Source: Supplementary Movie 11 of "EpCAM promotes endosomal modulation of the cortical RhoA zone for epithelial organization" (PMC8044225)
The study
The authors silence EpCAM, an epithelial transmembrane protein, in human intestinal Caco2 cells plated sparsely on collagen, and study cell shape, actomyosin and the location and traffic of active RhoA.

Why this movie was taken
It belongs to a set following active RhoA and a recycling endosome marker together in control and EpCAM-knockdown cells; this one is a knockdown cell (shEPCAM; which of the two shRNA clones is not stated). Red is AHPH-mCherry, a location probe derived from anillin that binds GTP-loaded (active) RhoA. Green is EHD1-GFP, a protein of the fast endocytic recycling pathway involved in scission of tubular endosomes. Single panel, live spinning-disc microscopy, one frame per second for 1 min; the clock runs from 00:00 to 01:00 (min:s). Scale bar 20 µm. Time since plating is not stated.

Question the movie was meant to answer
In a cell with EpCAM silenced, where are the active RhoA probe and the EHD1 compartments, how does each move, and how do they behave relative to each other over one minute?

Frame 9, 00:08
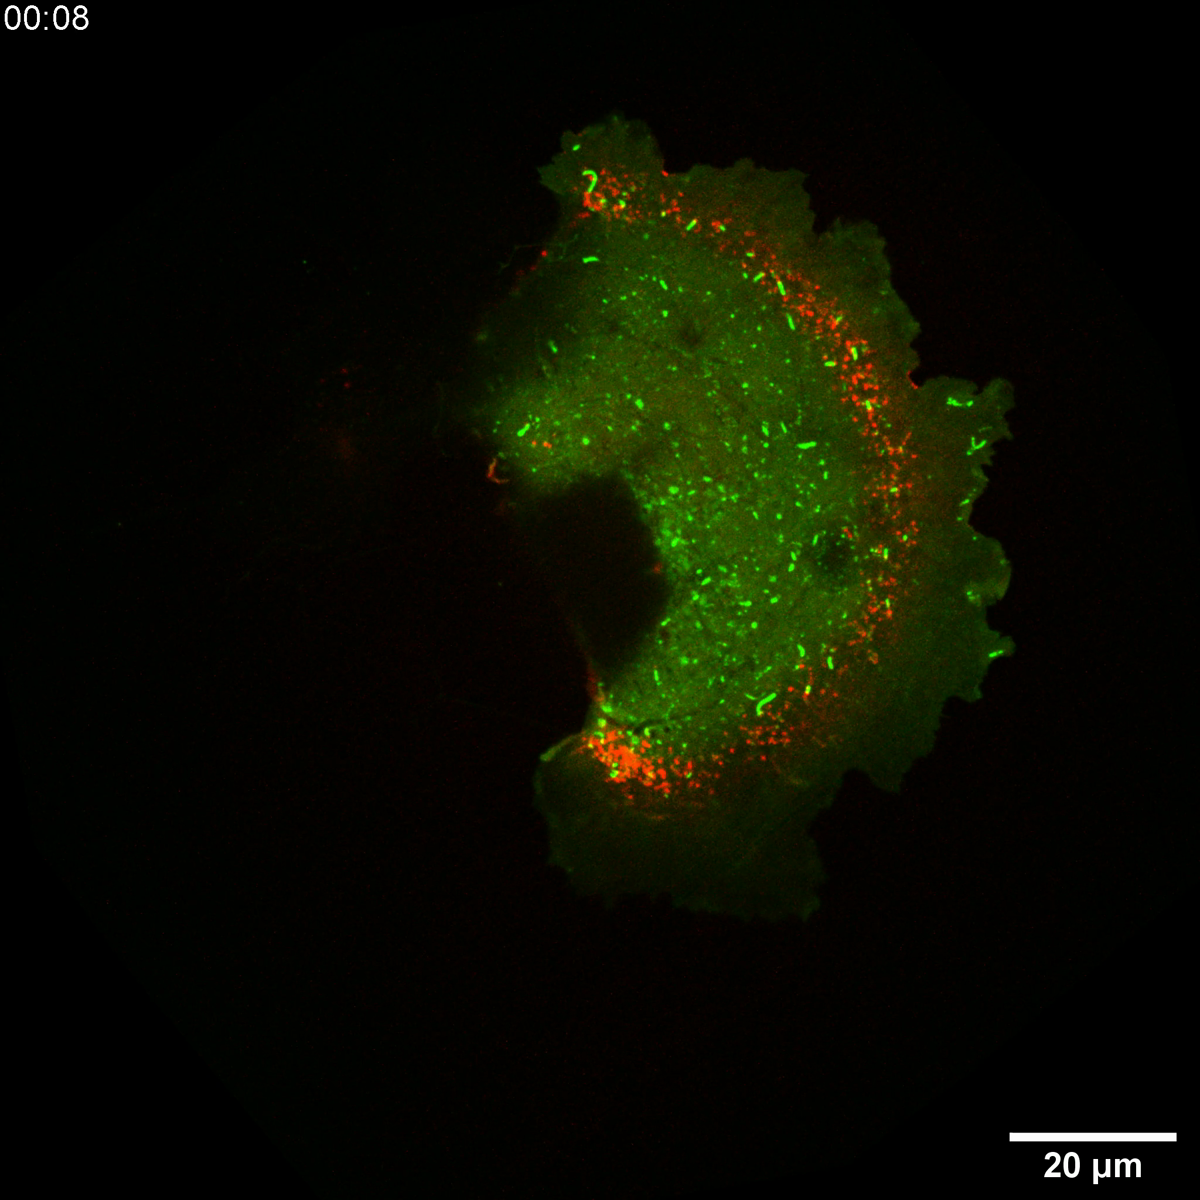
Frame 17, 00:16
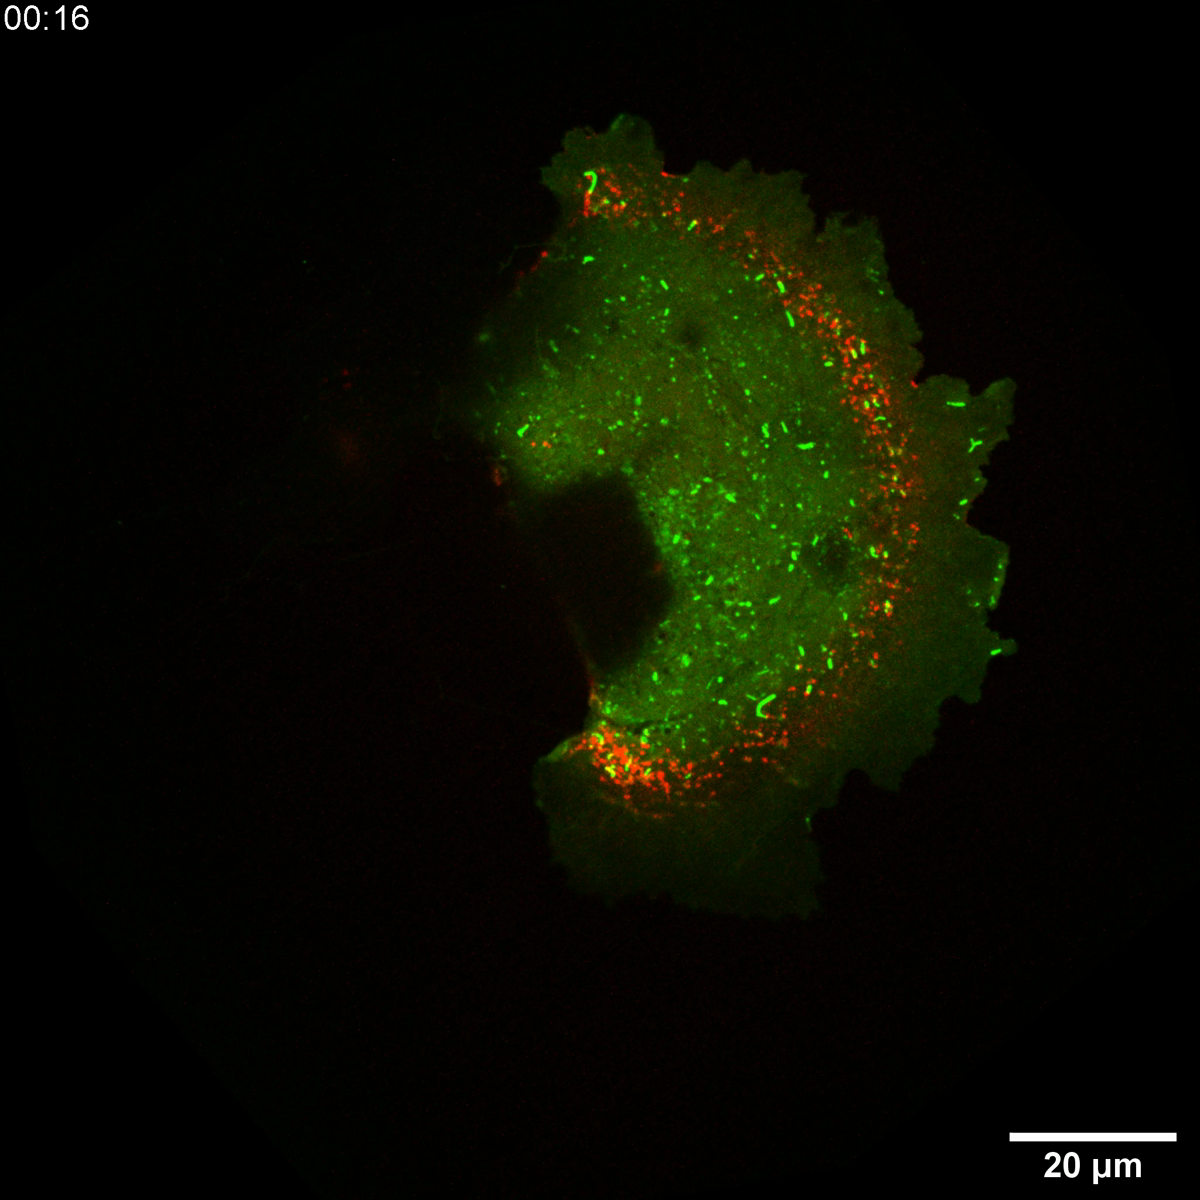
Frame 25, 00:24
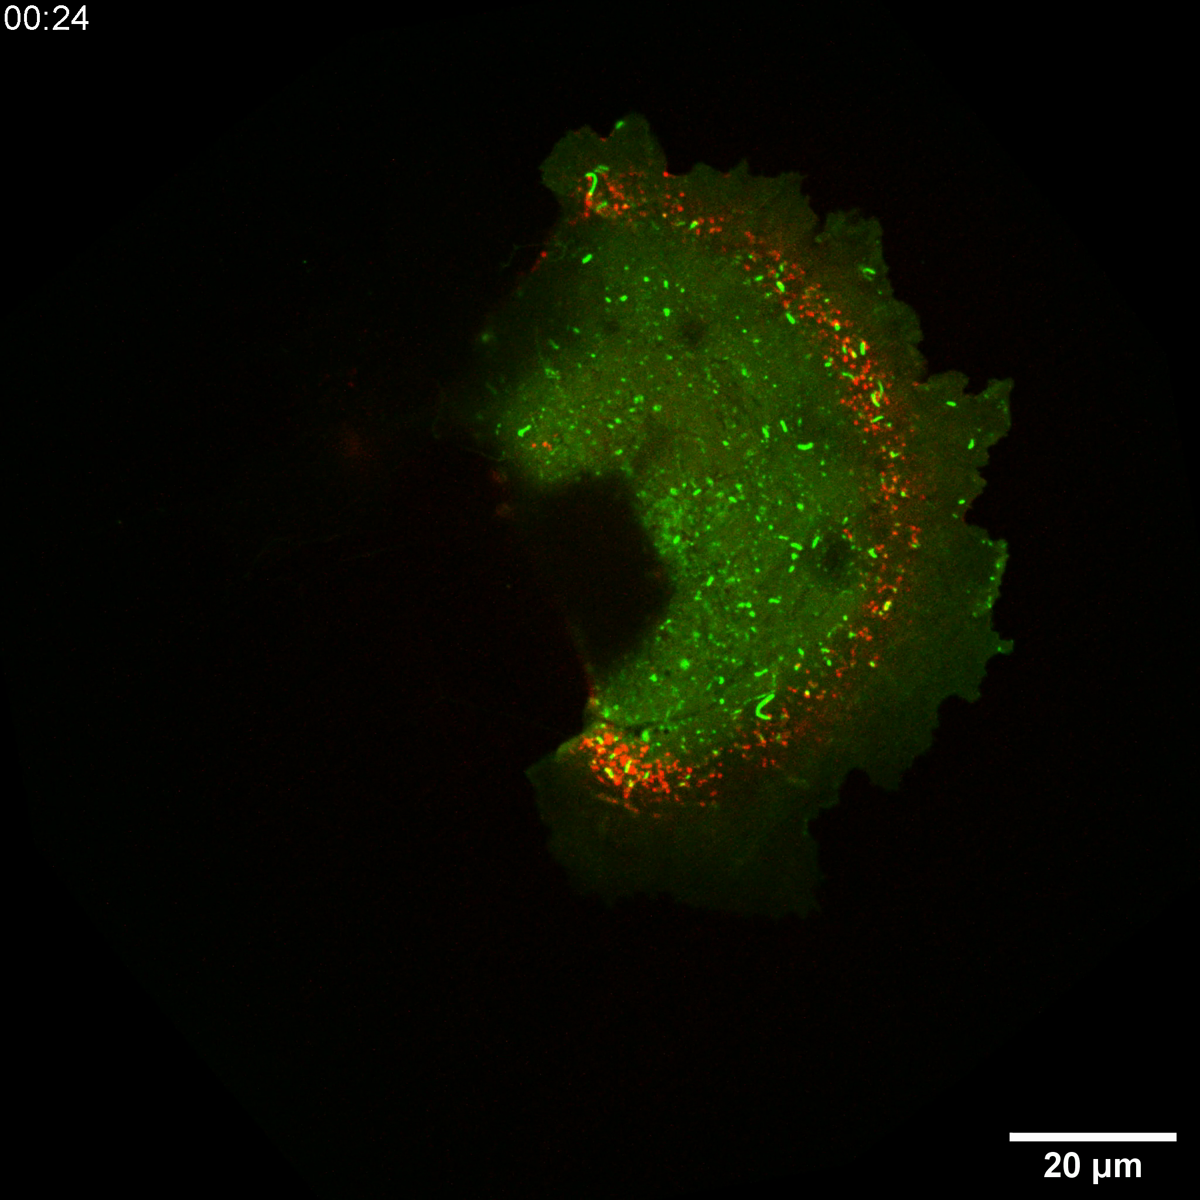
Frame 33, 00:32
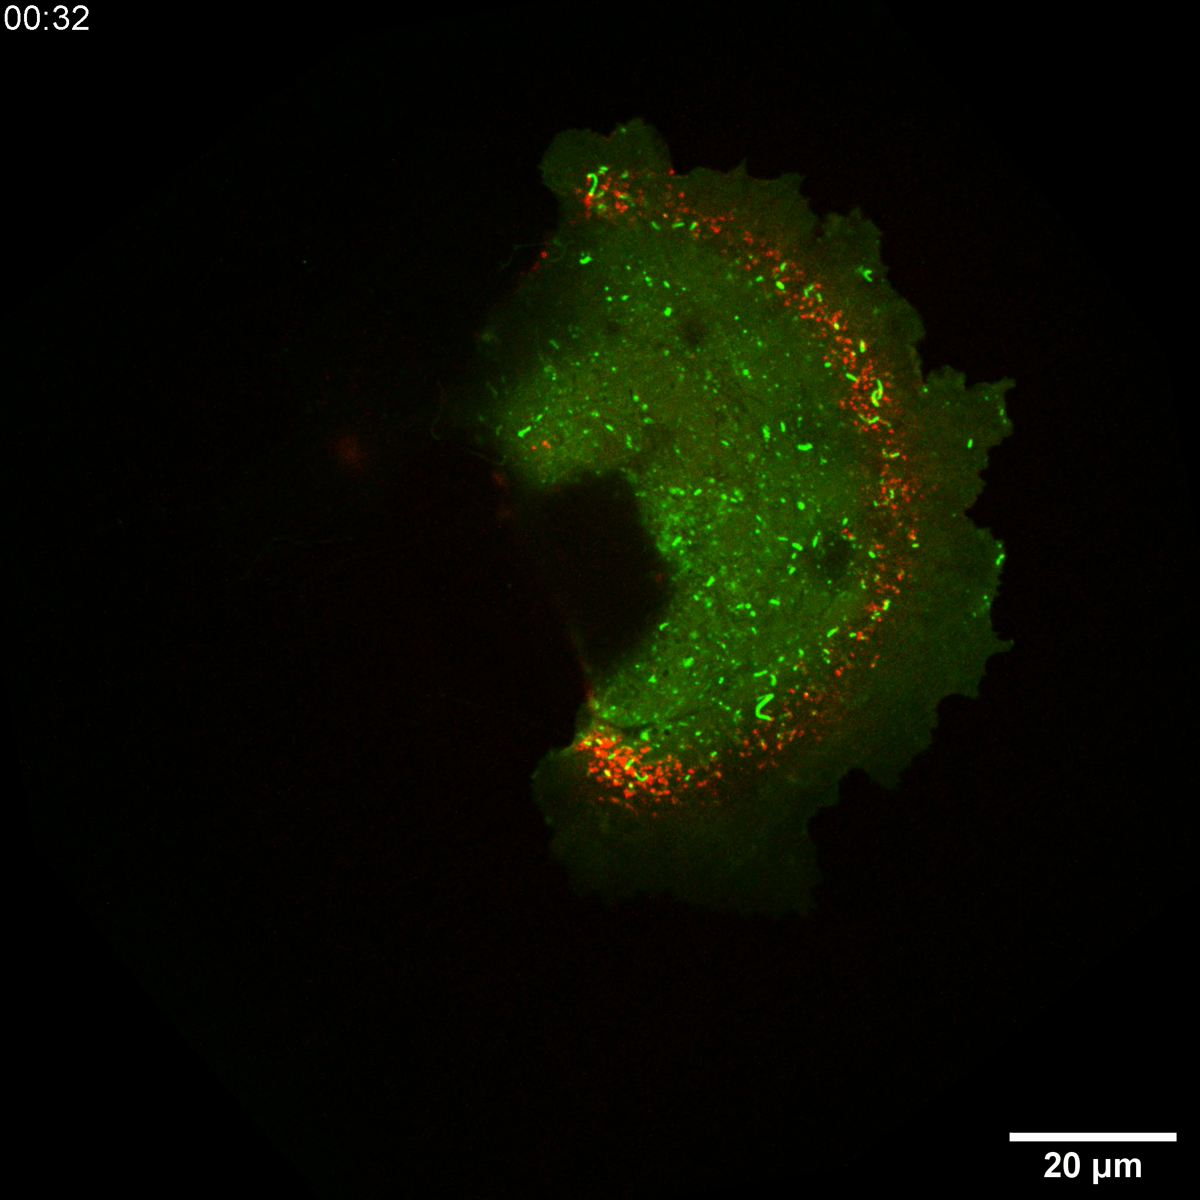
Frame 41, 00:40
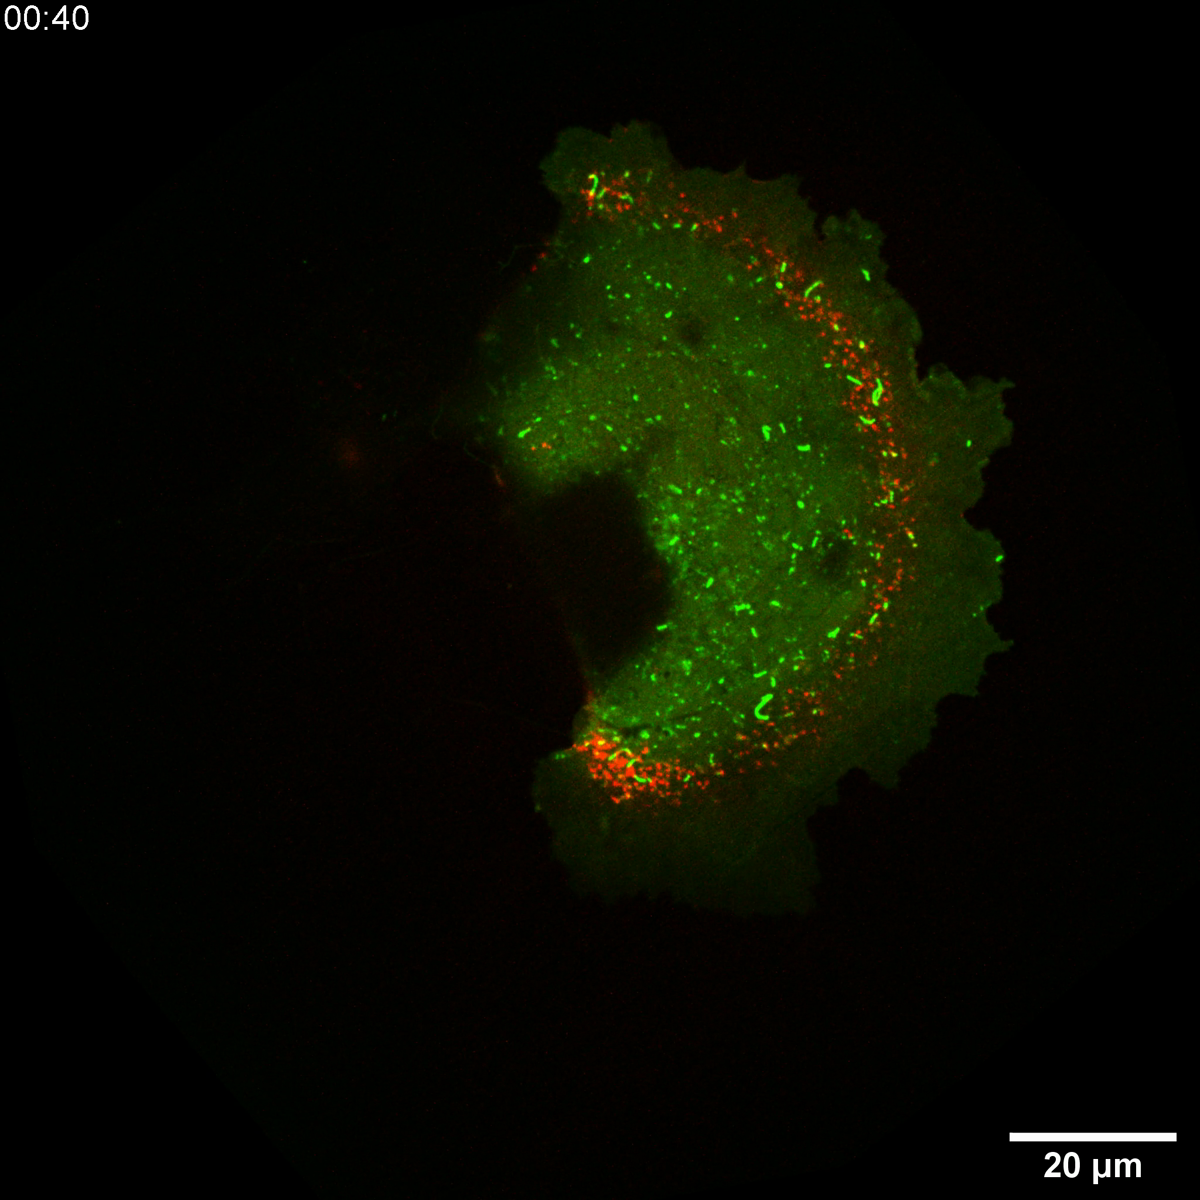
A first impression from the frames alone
Active-RhoA probe builds up on one recycling tubule, covers nearly all of it, then leaves while the EHD1 tubule stays. Seen: AHPH gathers on an existing EHD1 tubule from about 00:08, matches nearly its whole length around 00:23, and has largely gone by about 00:35-00:37, while EHD1 changes far less and the tubule does not travel. Inference: a cycle of RhoA-GTP loading and release, or of GTP hydrolysis, on a recycling membrane lasting about 25 s. The match along the length argues against a single small vesicle, but a second membrane docking and leaving remains possible. The background asks only how the two markers behave together and does not describe such a pulse.

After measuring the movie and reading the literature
Active-RhoA spot passes over a recycling tubule
In one event in one cell lacking EpCAM, an already bright patch of active-RhoA probe meets a recycling tubule, overlaps it for about 20-25 seconds and most visibly continues on the other side, so this looks more like structures touching or crossing than RhoA switching on and off on the tubule, although the latter is not excluded.

Limits first. This is one tubule in one cell. The compressed video cannot show whether membranes fuse or lie at different depths, and the local AHPH total, which I first relied on, proved too noisy to tell transit from loading.

The first reader saw the active-RhoA probe (AHPH) gather on a short EHD1 tubule, cover it and leave, and read this as RhoA loading and release. The rise and fall on the tubule is real. Bleach-corrected AHPH doubles from frame 9 to 25 and is back by frame 36, and the same happens in a mask of fixed shape. Bleed-through is about a tenth of green and cannot cause it.

Other parts of the description fail. The tubule moves about 1 um in the first 20 s, towards an AHPH patch that was already there. Its EHD1 area triples and then shrinks nearly to nothing. The main AHPH spot does not appear and vanish: it can be linked in 60 of 60 frames, from below the tubule, through it, to above it, where it outlasts the EHD1 signal. The offset between the two colours reverses sign at best overlap.

Some measurements go against this. Around frames 16-21 there are two or three candidate peaks. A second spot, probably from the same patch, stays on the lower tubule and fades in place at frame 35. Local AHPH falls 15-24% afterwards, while belt discs typically gain; in the smallest disc, 7 of 146 belt sites show as large a rise and fall. Partial release on the tubule therefore stays possible.

Such rises are no commoner than when the red channel is shifted: 4 of 31 tracks against 2-6 of 31 here, and 1 of 22 and 2 of 70 in the control. The steady association of the markers does exceed these nulls, in line with the paper. No full-length pulse is seen in the knockdown close-up; the control close-up shows a vesicle touching and leaving EHD1 spots.

The paper already treats these encounters as timed contacts; 20-25 s is ordinary in its knockdown plot, and it describes entry and exit in controls. Figures 6-9 and Supplementary Figures 9-10 add static or single-marker views and no per-tubule trace. The nearest outside precedent is kiss-and-run on EHD1 compartments.

I conclude: a contact or crossing, about 75%; RhoA cycling, wholly or in part, about 12%; EHD1 turnover about 10%; artefact alone about 3%. What remains new is one contact ending within a minute in a knockdown cell, inside the published spread.

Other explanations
1. RhoA-GTP loading then release or hydrolysis on this membrane, wholly or for the second spot: about 12%. For: rise and fall also in a fixed mask; second spot fades in place; 15-24% local fall afterwards. Against: AHPH patch visible before contact, main spot continuous through and beyond it, no clear local rise in the 12- and 16-px discs.

2. EHD1 is the changing partner: it assembles on or beside an AHPH-bearing membrane and then disassembles: about 10%. For: EHD1 area triples then nearly vanishes while the AHPH spot persists. Against: part of the tubule exists earlier and moves in; it could leave focus.

3. Artefact alone (bleed-through, clipping, compression): about 3%. For: green clipped, video compressed. Against: crosstalk about 0.1; red peaks are separate from the tubule before and after.

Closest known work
PMC8044225 (source, opened): same probes, same movie; timed AHPH-EHD1 contacts, with entry and exit in control. Left as new: only the frame-by-frame trace of one contact that ends within the minute in a KD cell.

PMC9359993 (opened, passages): FERARI kiss-and-run of Rab5/Rab11 vesicles on SNX1/EHD1 compartments, residence in steps of 4 s (HeLa) or 7 s (worm). Same: a vesicle touches a tubule for seconds and leaves. Differs: Rab vesicles, not active RhoA; no EpCAM.

PMC6646525 (opened, passages): review of Rho GTPases on endomembranes; no such pulse in the passages read.

PMC4214196 (search abstract only): GRAF1, MICAL-L1 and EHD1 in tubule vesiculation; its relevance to Rho is my own inference.

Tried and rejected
Flat local AHPH total as proof of transit: withdrawn. The 8-px disc does rise and fall, and belt discs vary by 17-34%. EHD1 mask growth as the cause of the rise: rejected by the fixed mask. Crosstalk and bleaching as the cause: rejected. Belt-wide pulse search: 4/35 tracks (0.11), nulls 0.03-0.14; second threshold 4/31, nulls 2-6/31: no excess, though with few events it has little power. Two runs failed (control part of 16, and 25) and were redone as 33. Upper belt tubules inspected, no better match. Late offsets in Movie 12 are drawn by neighbouring spots and not used. A lower red piece (y~618) was proposed as part of the split patch; it cannot be linked back before f25, so this is dropped.

